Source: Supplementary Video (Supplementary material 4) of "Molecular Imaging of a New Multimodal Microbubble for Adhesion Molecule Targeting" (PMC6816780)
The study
The authors test a polyvinyl alcohol-based, air-filled microbubble contrast agent (about 3.7 µm across when hydrated) whose streptavidin surface carries antibodies against adhesion molecules. They examine how it interacts with endothelial cells and macrophages in models of inflammation.

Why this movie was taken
It belongs to the flow chamber experiments, meant to mimic physiological conditions better than static tests. Human umbilical vein endothelial cells (HUVECs), grown to confluence on the upper surface of a channel slide, were stimulated with TNF-α (10 ng/mL, about 6 h). Microbubbles carrying anti-E-selectin (ESEL) antibody (2 million per mL) were drawn through at 37 °C, at about 9.5 mm/s and 2 dyn/cm² shear stress; in the protocol this lasts 2 min, after a 30 s medium wash. Single greyscale panel, Nikon Ti microscope; the imaging mode is not stated. No clock or scale bar is visible; frame interval, and whether the clip covers the whole 2 min, are not stated.

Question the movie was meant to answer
How do anti-E-selectin microbubbles behave as they flow over stimulated endothelial cells?

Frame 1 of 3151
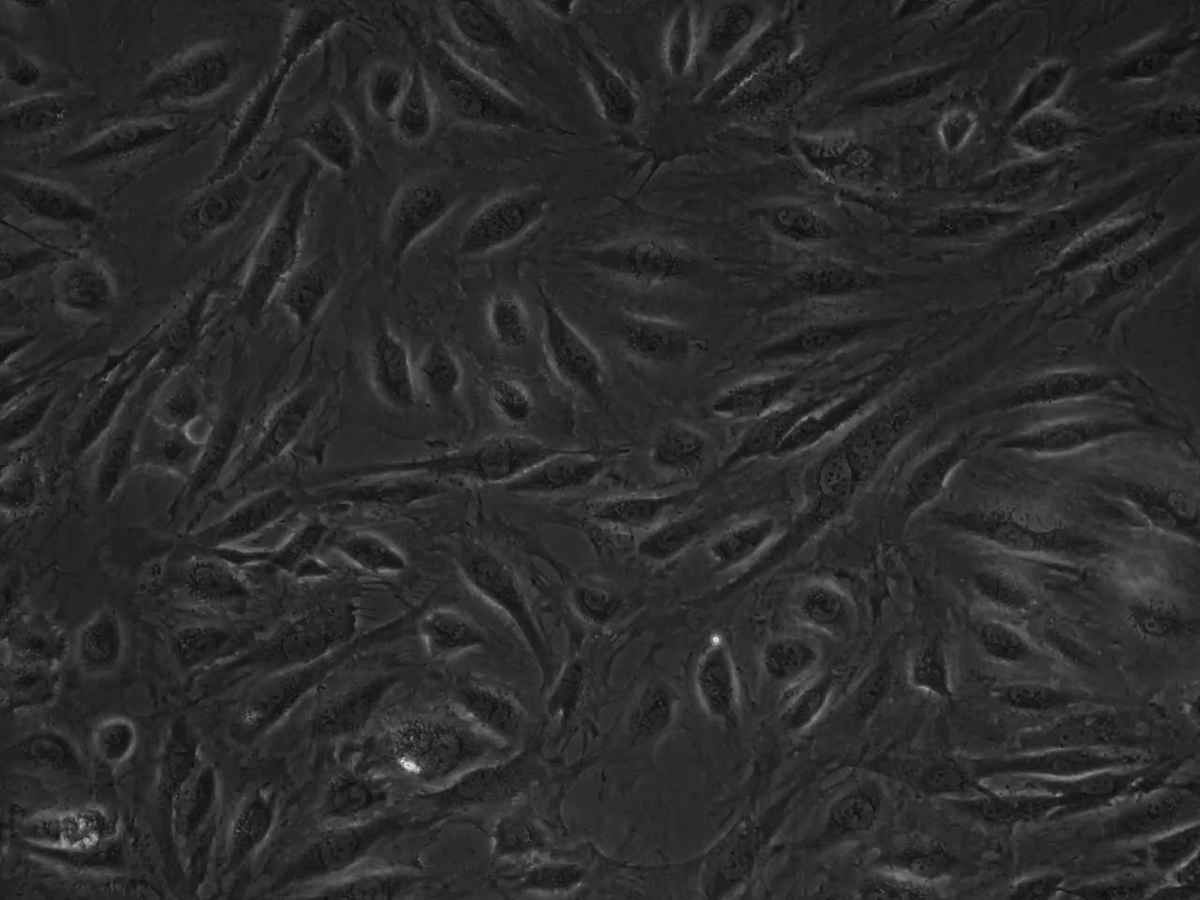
The cells here are a HUVEC sheet that TNF-α has been pushing into an inflamed state for about 6 h. In endothelium generally, TNF-α acts through NF-κB to switch on E-selectin synthesis, and by 6 h surface levels are at or near their peak (6-8 h in one HUVEC study, PMC10366498). In a venule, E-selectin captures passing leukocytes through fast, reversible bonds to their surface glycans, so they roll. Here an anti-E-selectin antibody on an air-filled bubble replaces the leukocyte ligand, and the test is whether its bonds form quickly enough, and hold strongly enough, to stop a bubble against 2 dyn/cm² of shear. The cells line the channel's upper surface, so buoyancy probably brings bubbles to them.

The endothelium is spread and attached, its thick nuclear regions haloed as in phase contrast and joined by very thin lamellae. Many cells are spindle-shaped and lie in local swirls rather than along one axis, as expected without long exposure to flow. TNF-α may contribute to the elongation, but there is no untreated comparison. A few cells are rounded, perhaps stressed or loosely attached. E-selectin itself is unlabelled, so only bubble capture can report it. No clear population of bubbles is bound yet; one bright point beside a cell could be an early arrival or debris.

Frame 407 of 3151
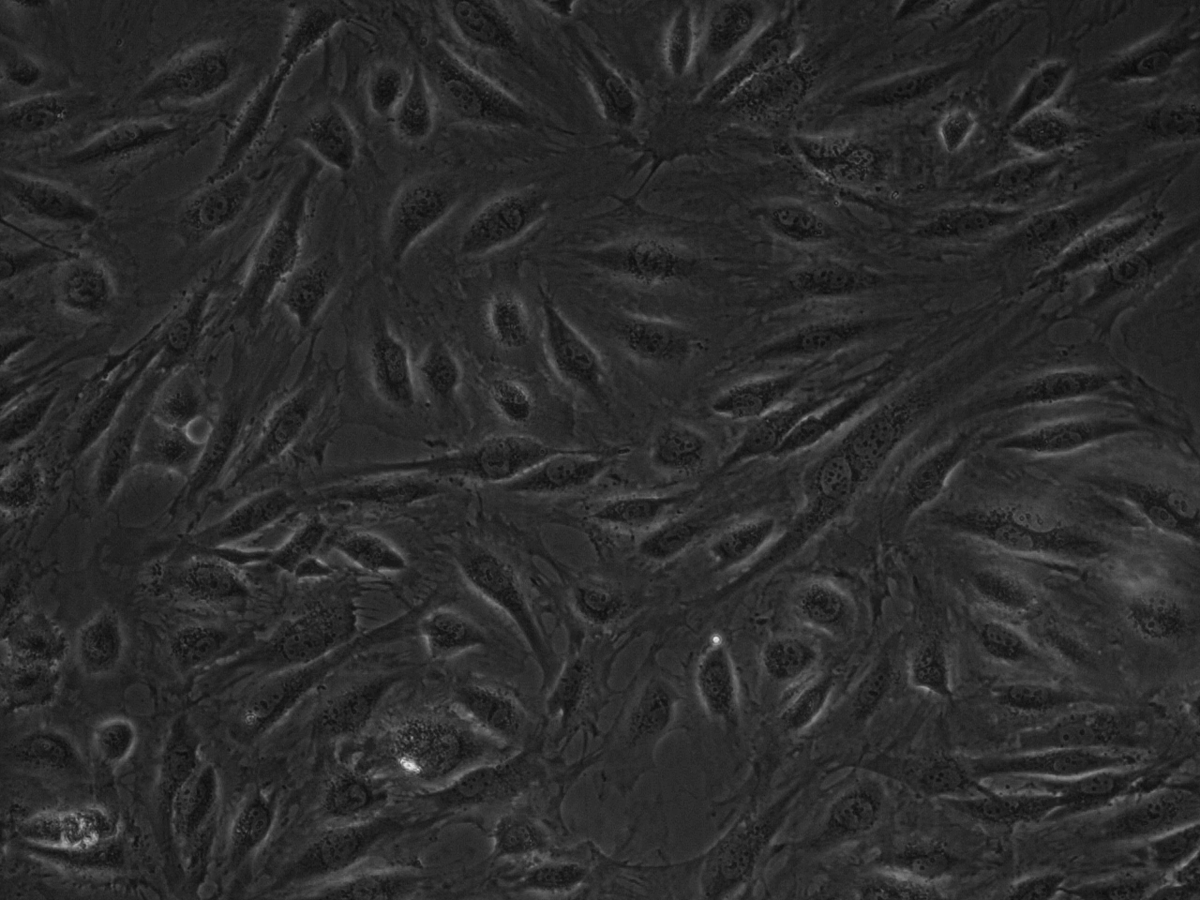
The endothelium has not yet captured any bubbles, and the sheet itself is essentially unchanged: cell outlines, contacts and thin lamellae stay in place, and the few rounded cells have neither detached nor spread. The slightly crisper nuclei and granules probably reflect focus rather than a cell response. This stability suggests little time has passed relative to endothelial shape change, and gives a nearly empty baseline against which later captures can be counted.

Fluid is nevertheless moving over the cells. Near frame 301 one object, two to three bubble widths across, is swept straight over the sheet without sticking, perhaps a clump, a loose cell or an oversized bubble. Almost nothing else crosses. The absence of binding therefore does not argue against E-selectin; most likely the bubble suspension has not reached this field, perhaps because the wash or tubing volume is still clearing. Bubbles moving at several mm/s could also blur too faintly to see.

The bright point at the tip of one spindle cell has neither rolled nor released. It is firmly held, but since it was there from the start, pre-existing debris now seems likelier than a newly captured bubble.

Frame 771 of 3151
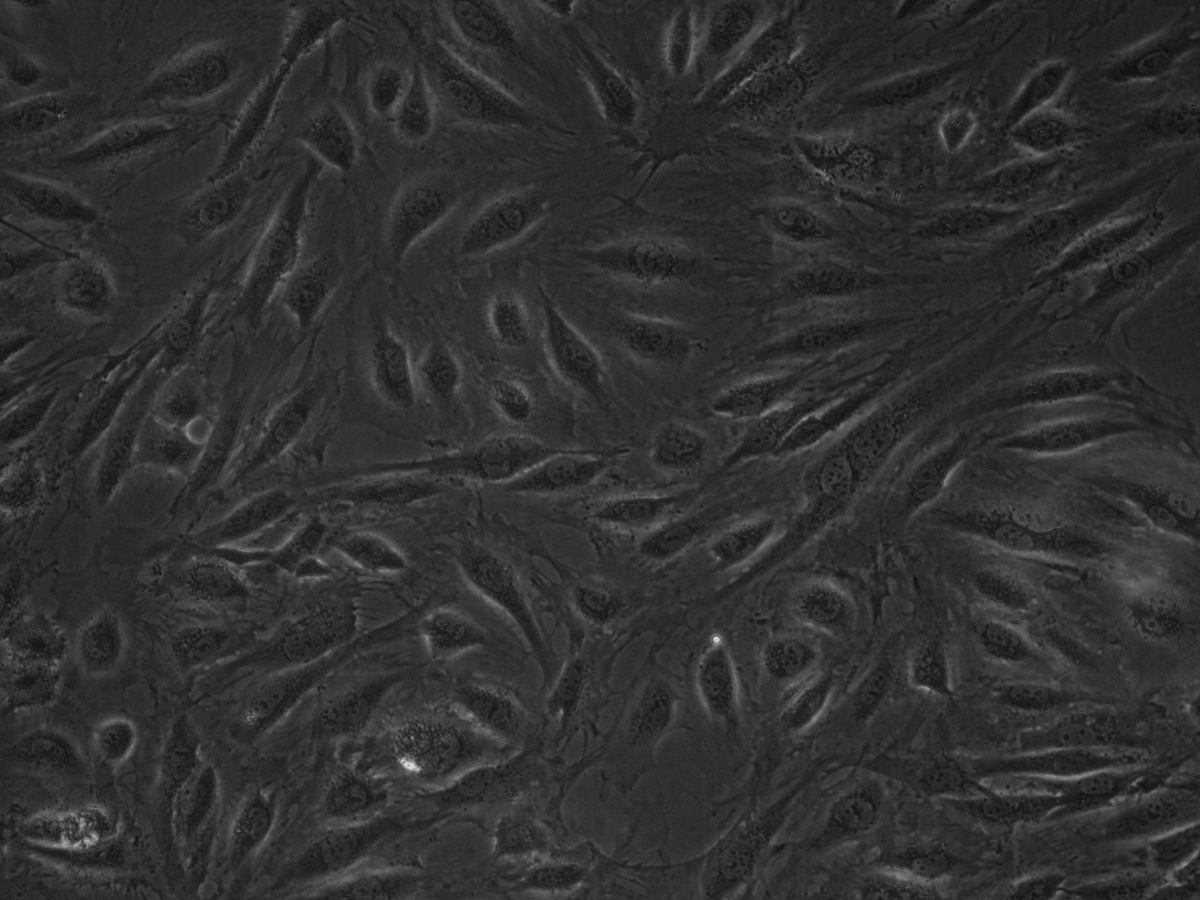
The endothelium still holds no captured bubbles about a quarter of the way through the clip, although the first ones are probably now being carried over it. From about frame 450, very faint straight streaks cross the sheet, usually none or a few at a time and all along one axis. Near frame 550 one slower streak advances about eleven bubble widths between consecutive pictures while the cells beneath stay still, as expected of a drifting bubble blurred during each exposure. The diffuse background also brightens by about a tenth, perhaps because bubbles elsewhere in the channel depth scatter light, though a change in lamp or camera could do the same.

Delivery has therefore begun but is sparse, so the lack of capture still says little about E-selectin. The few bubbles passing probably travel too fast or too far from the cells for antibody to meet its target.

The cells have not visibly moved, retracted or detached, and even the thin lamellae and fine strands spanning gaps keep their form, so the sheet's adhesions withstand this flow. The bright point at the spindle cell's tip stays fixed, which further favours old debris. The very bright material in two granular cells is equally static and should not be counted as binding either.

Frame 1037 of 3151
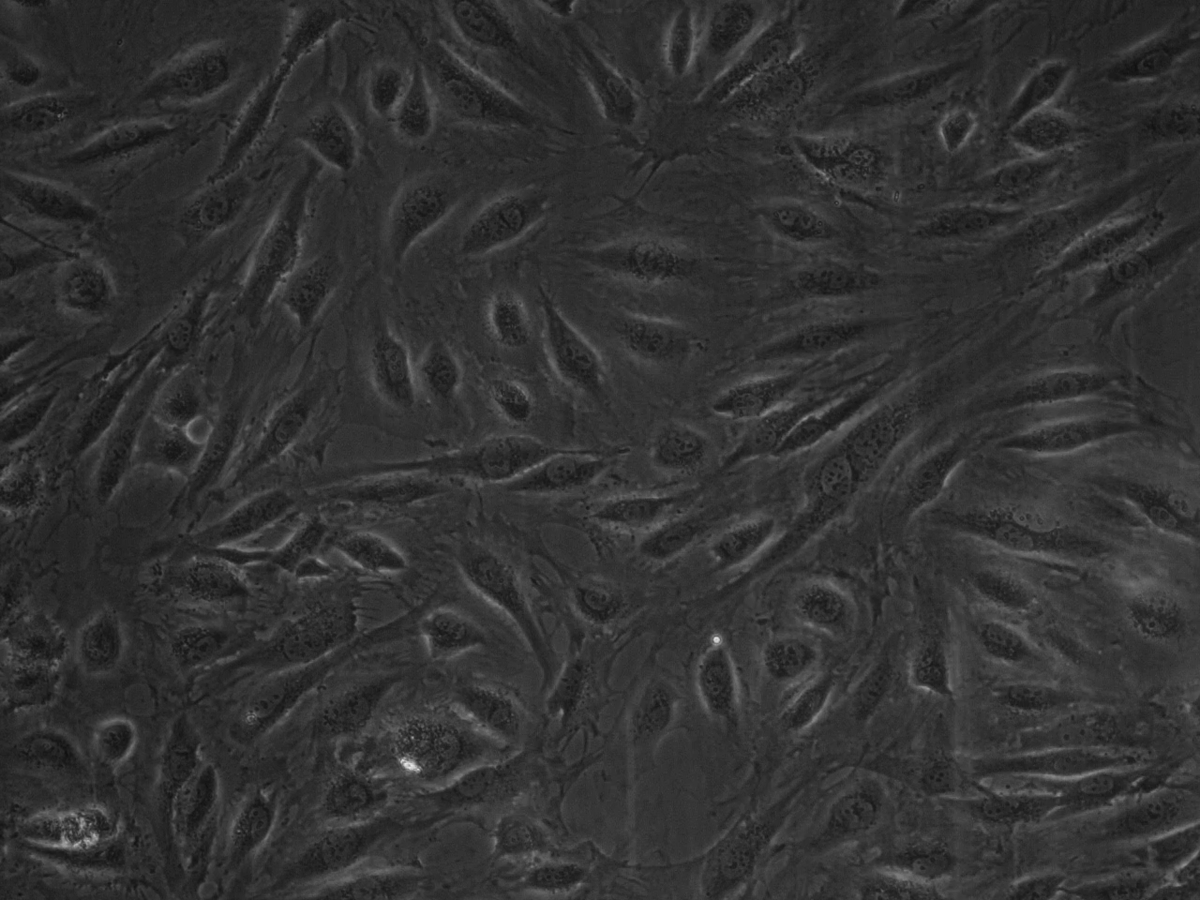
Many more bubbles are now being carried over the endothelium, but no cell has yet stopped one. The faint straight streaks that were rare before increase several-fold, all parallel and cutting across the cells' own swirls. They change position from picture to picture while the cells beneath stay still, and none runs across the flow axis, so bubbles blurred by fast flow are much likelier than a video artefact. Late delivery therefore no longer fully explains the lack of binding.

Their broad, soft look suggests many travel away from the cell surface, where antibody cannot reach E-selectin. A gas bubble this small rises only some micrometres per second, far slower than it is swept along, so early arrivals probably pass before buoyancy brings them to the cells. Capture would need wall contact first, then bonds formed within that brief encounter. The endothelium shows no retraction or detachment.

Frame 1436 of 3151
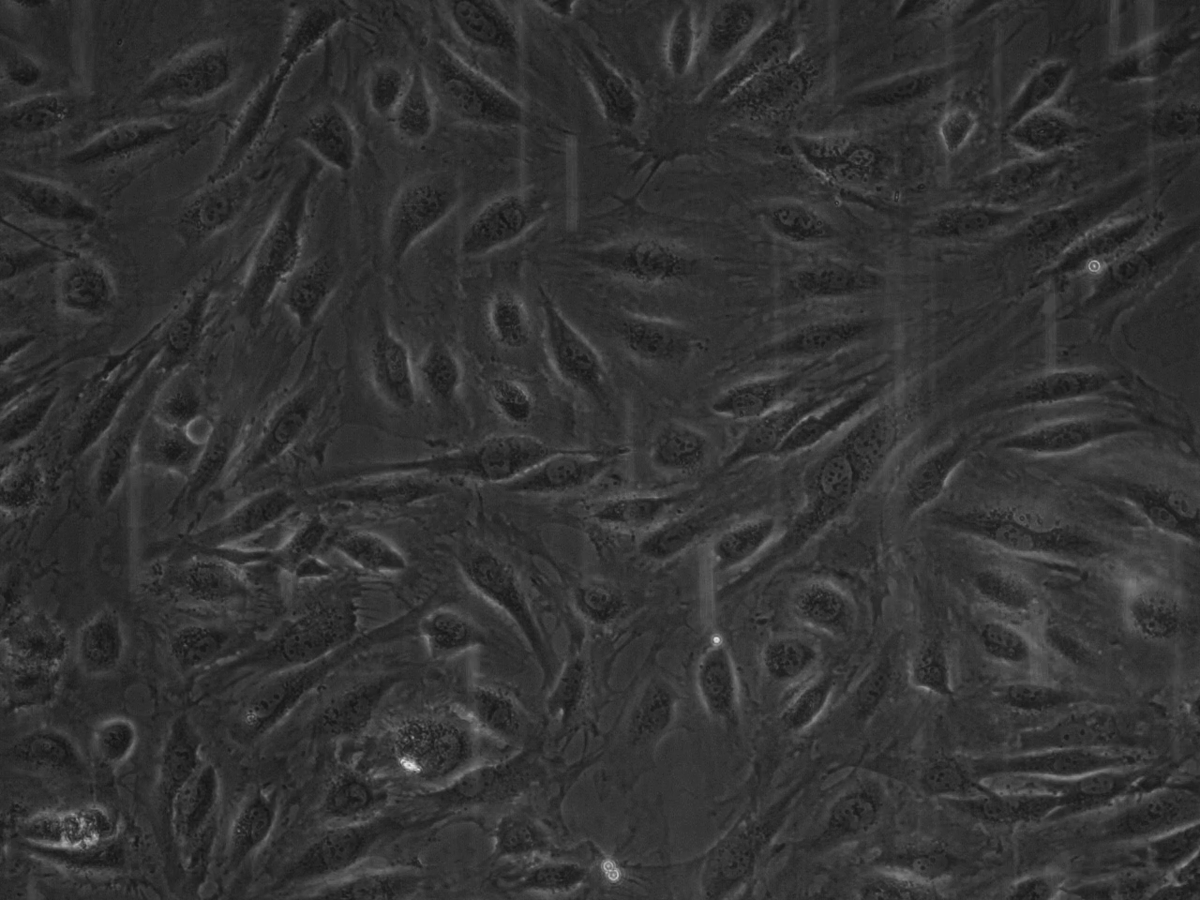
The TNF-α-stimulated endothelium has now made its first clear capture. A bubble appears on a slender cell partway through the interval and stays put to the end, moving no more than a fraction of its width. That looks like firm arrest rather than leukocyte-like rolling, probably because several antibody–E-selectin bonds share the drag and release slowly, although nonspecific sticking cannot be excluded without a control.

A close pair of bubbles has also just appeared at a thin lamellar edge. It is sharp, so nearly stationary, but its hold is untested; the two may have arrived as an aggregate.

More bubbles are passing, now as distinct parallel streaks, which strengthens the earlier interpretation of flow. The short, well-defined streaks are probably slower bubbles near the cells. At this shear, a bubble skimming the wall should move at several hundred micrometres per second, leaving milliseconds for bonding, so most escape. The sheet itself stays intact.

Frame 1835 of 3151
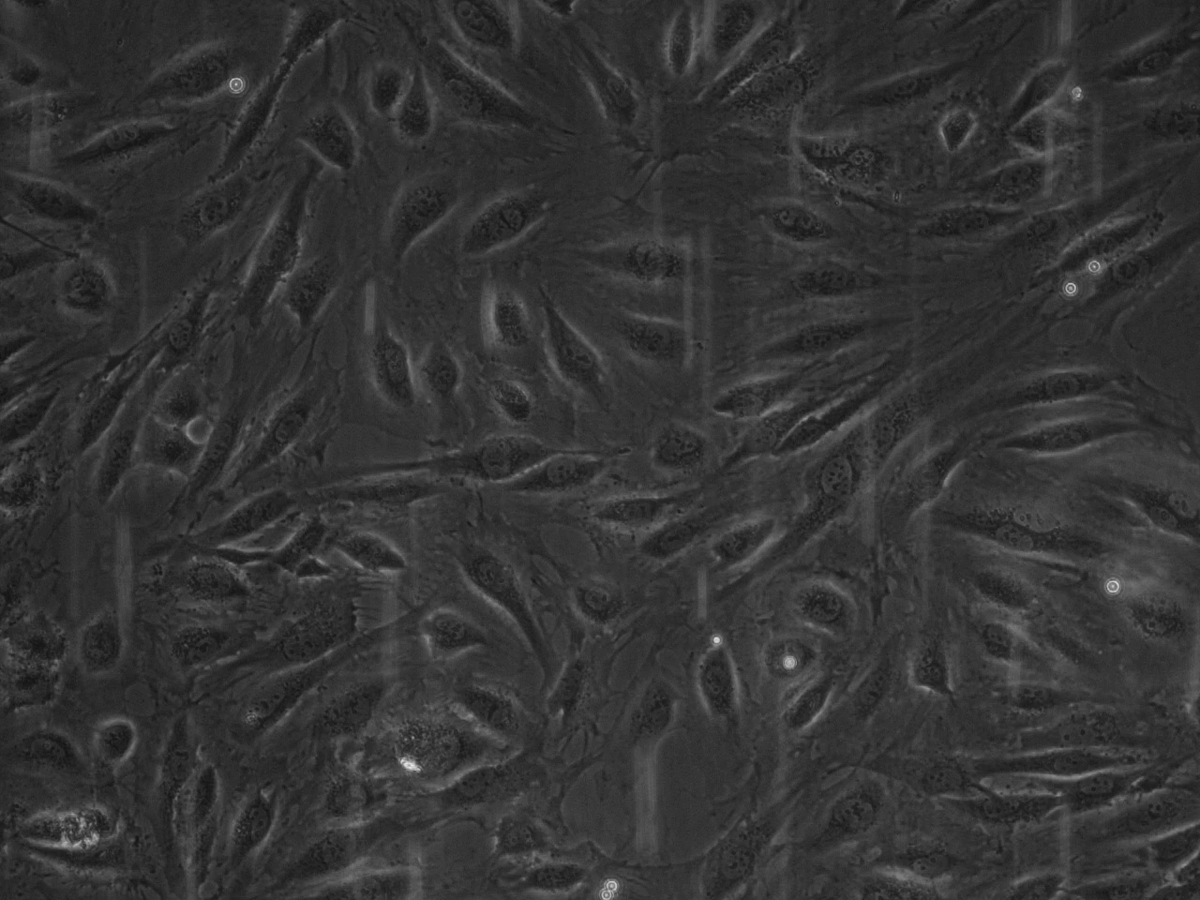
The endothelium is now capturing bubbles repeatedly, and it often brakes them before stopping them. In the second half of the interval bubbles appear at five new sites. One beside a large upstream cell travels nearly two bubble widths along the flow axis in two short runs, with a long pause between, and then holds. Another, next to the first capture, covers about one and a half widths in the same pause-and-run way and stops. A third, farther downstream, slides about a width and is slowing. The close pair also slid about a bubble width, swung round and stopped, so its hold is now tested.

This refines the earlier contrast with rolling: the first bubble sits still, but others move in stop-and-go steps. Probably antibody–E-selectin bonds break at the upstream edge while new ones form ahead, until enough share the drag. Membrane tethers could also give steps: when a rolling neutrophil breaks one tether, it jumps forward (PMC4928115).

No captured bubble is lost. The faster captures more likely reflect more bubbles reaching the wall than rising E-selectin, since new synthesis is slow. The two latest arrivals, including one over a rounded cell's nucleus, are untested, and nonspecific adhesion remains possible.

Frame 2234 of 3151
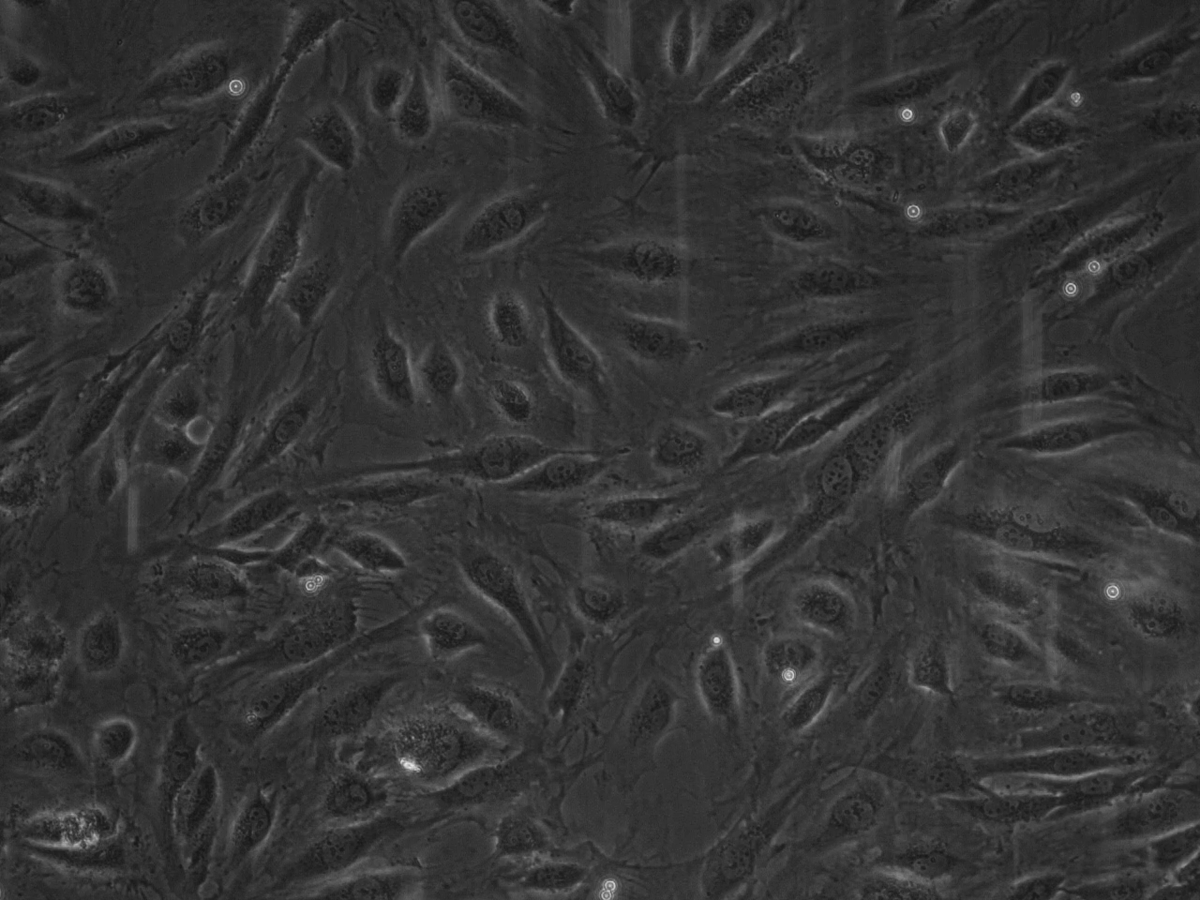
The endothelium keeps adding bubbles, and the common sequence is now a short slide followed by lasting arrest, but it also loses some for the first time. The bubble over the rounded cell's nucleus slid nearly a bubble width downstream early in the interval, came into sharper focus at the nuclear edge, and then held. The nucleus probably bulges into faster flow, so the bubble may have stopped where the drag was lower and contact with the membrane better, letting more antibody–E-selectin bonds form.

Two new bubbles have bound near each other, on or beside spindle cells: one shifted slightly and stopped, the other crept more than half a width while slowing. A small cluster has just appeared on a cell edge and is untested. The bubble captured earlier beside the large upstream cell stays put.

Capture is not always lasting. A cluster held near the downstream edge for some 70 frames, sliding about a bubble width, then broke away and left the field. A single bubble beside an upstream cell paused more briefly and was swept off. Both were recent arrivals, so probably too few bonds had formed to share the drag, although nonspecific contacts could release in the same way. No older capture is lost.

Three new lasting sites, against five before, mean capture is not accelerating, though the numbers are small. Streaks still pass and most cells remain bare, so brief wall contact probably limits capture more than E-selectin saturation does.

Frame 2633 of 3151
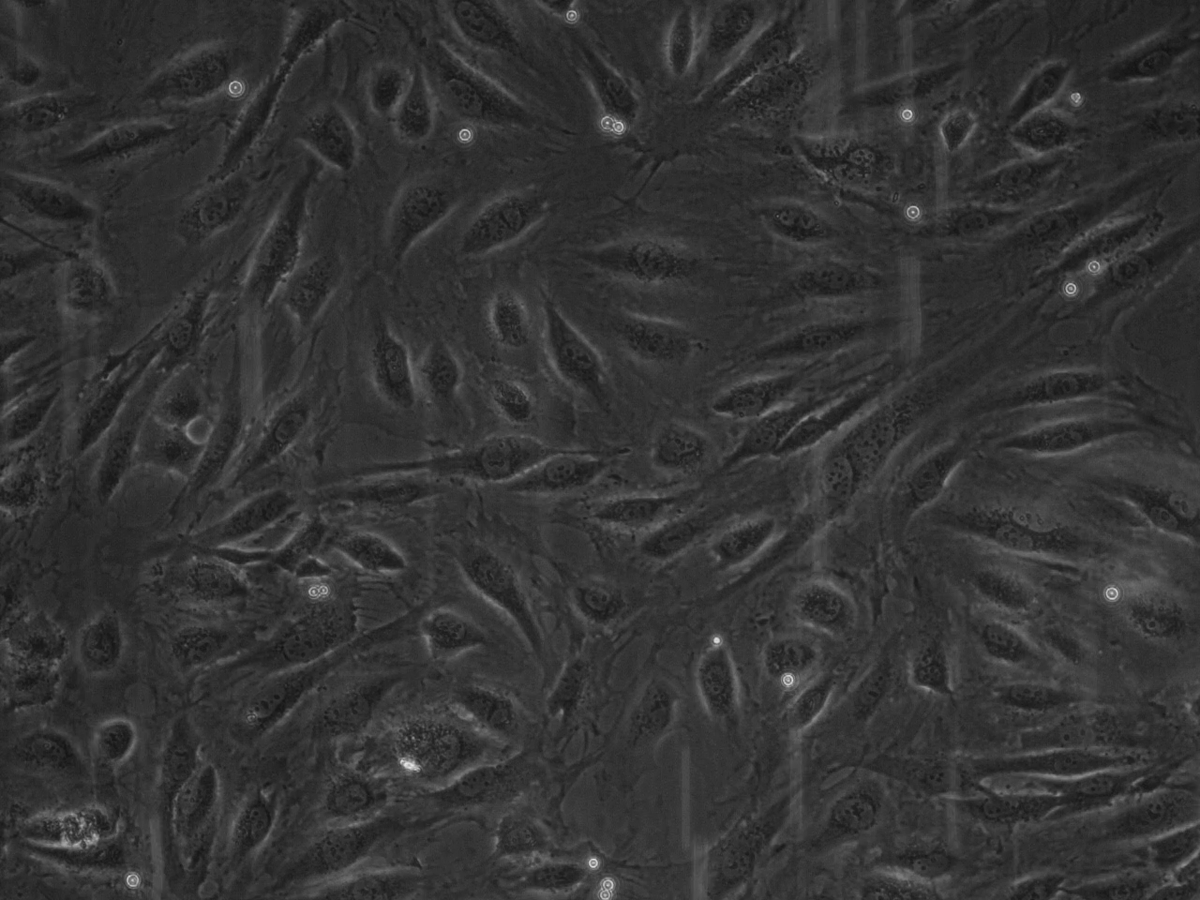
The endothelium again shows the reversible side of capture. One bubble held on a spindle cell near the upstream side, crept about a bubble width downstream, then disappeared; a small group beside another cell held more briefly before being swept off. Both losses came soon after arrival, while all the older captures remain. Probably too few antibody–E-selectin bonds had formed to share the drag, so each break loaded the rest until all failed, although a nonspecific contact could release in the same way.

Five new sites last to the end, including a cluster at a spindle cell's tip. Most were braked first: near the downstream edge one bubble slid more than two widths, quickly and then ever more slowly, and one near the upstream edge slid at least a width before stopping. The older small cluster at a cell edge swung broadside to the flow, slid part of a width and held, perhaps because turning brought more of its surface against the membrane. The bubble at the rounded cell's nuclear edge crept slightly further, so its hold was less complete than I described.

With five, three and five lasting sites, net capture looks roughly steady. The sheet stays intact.

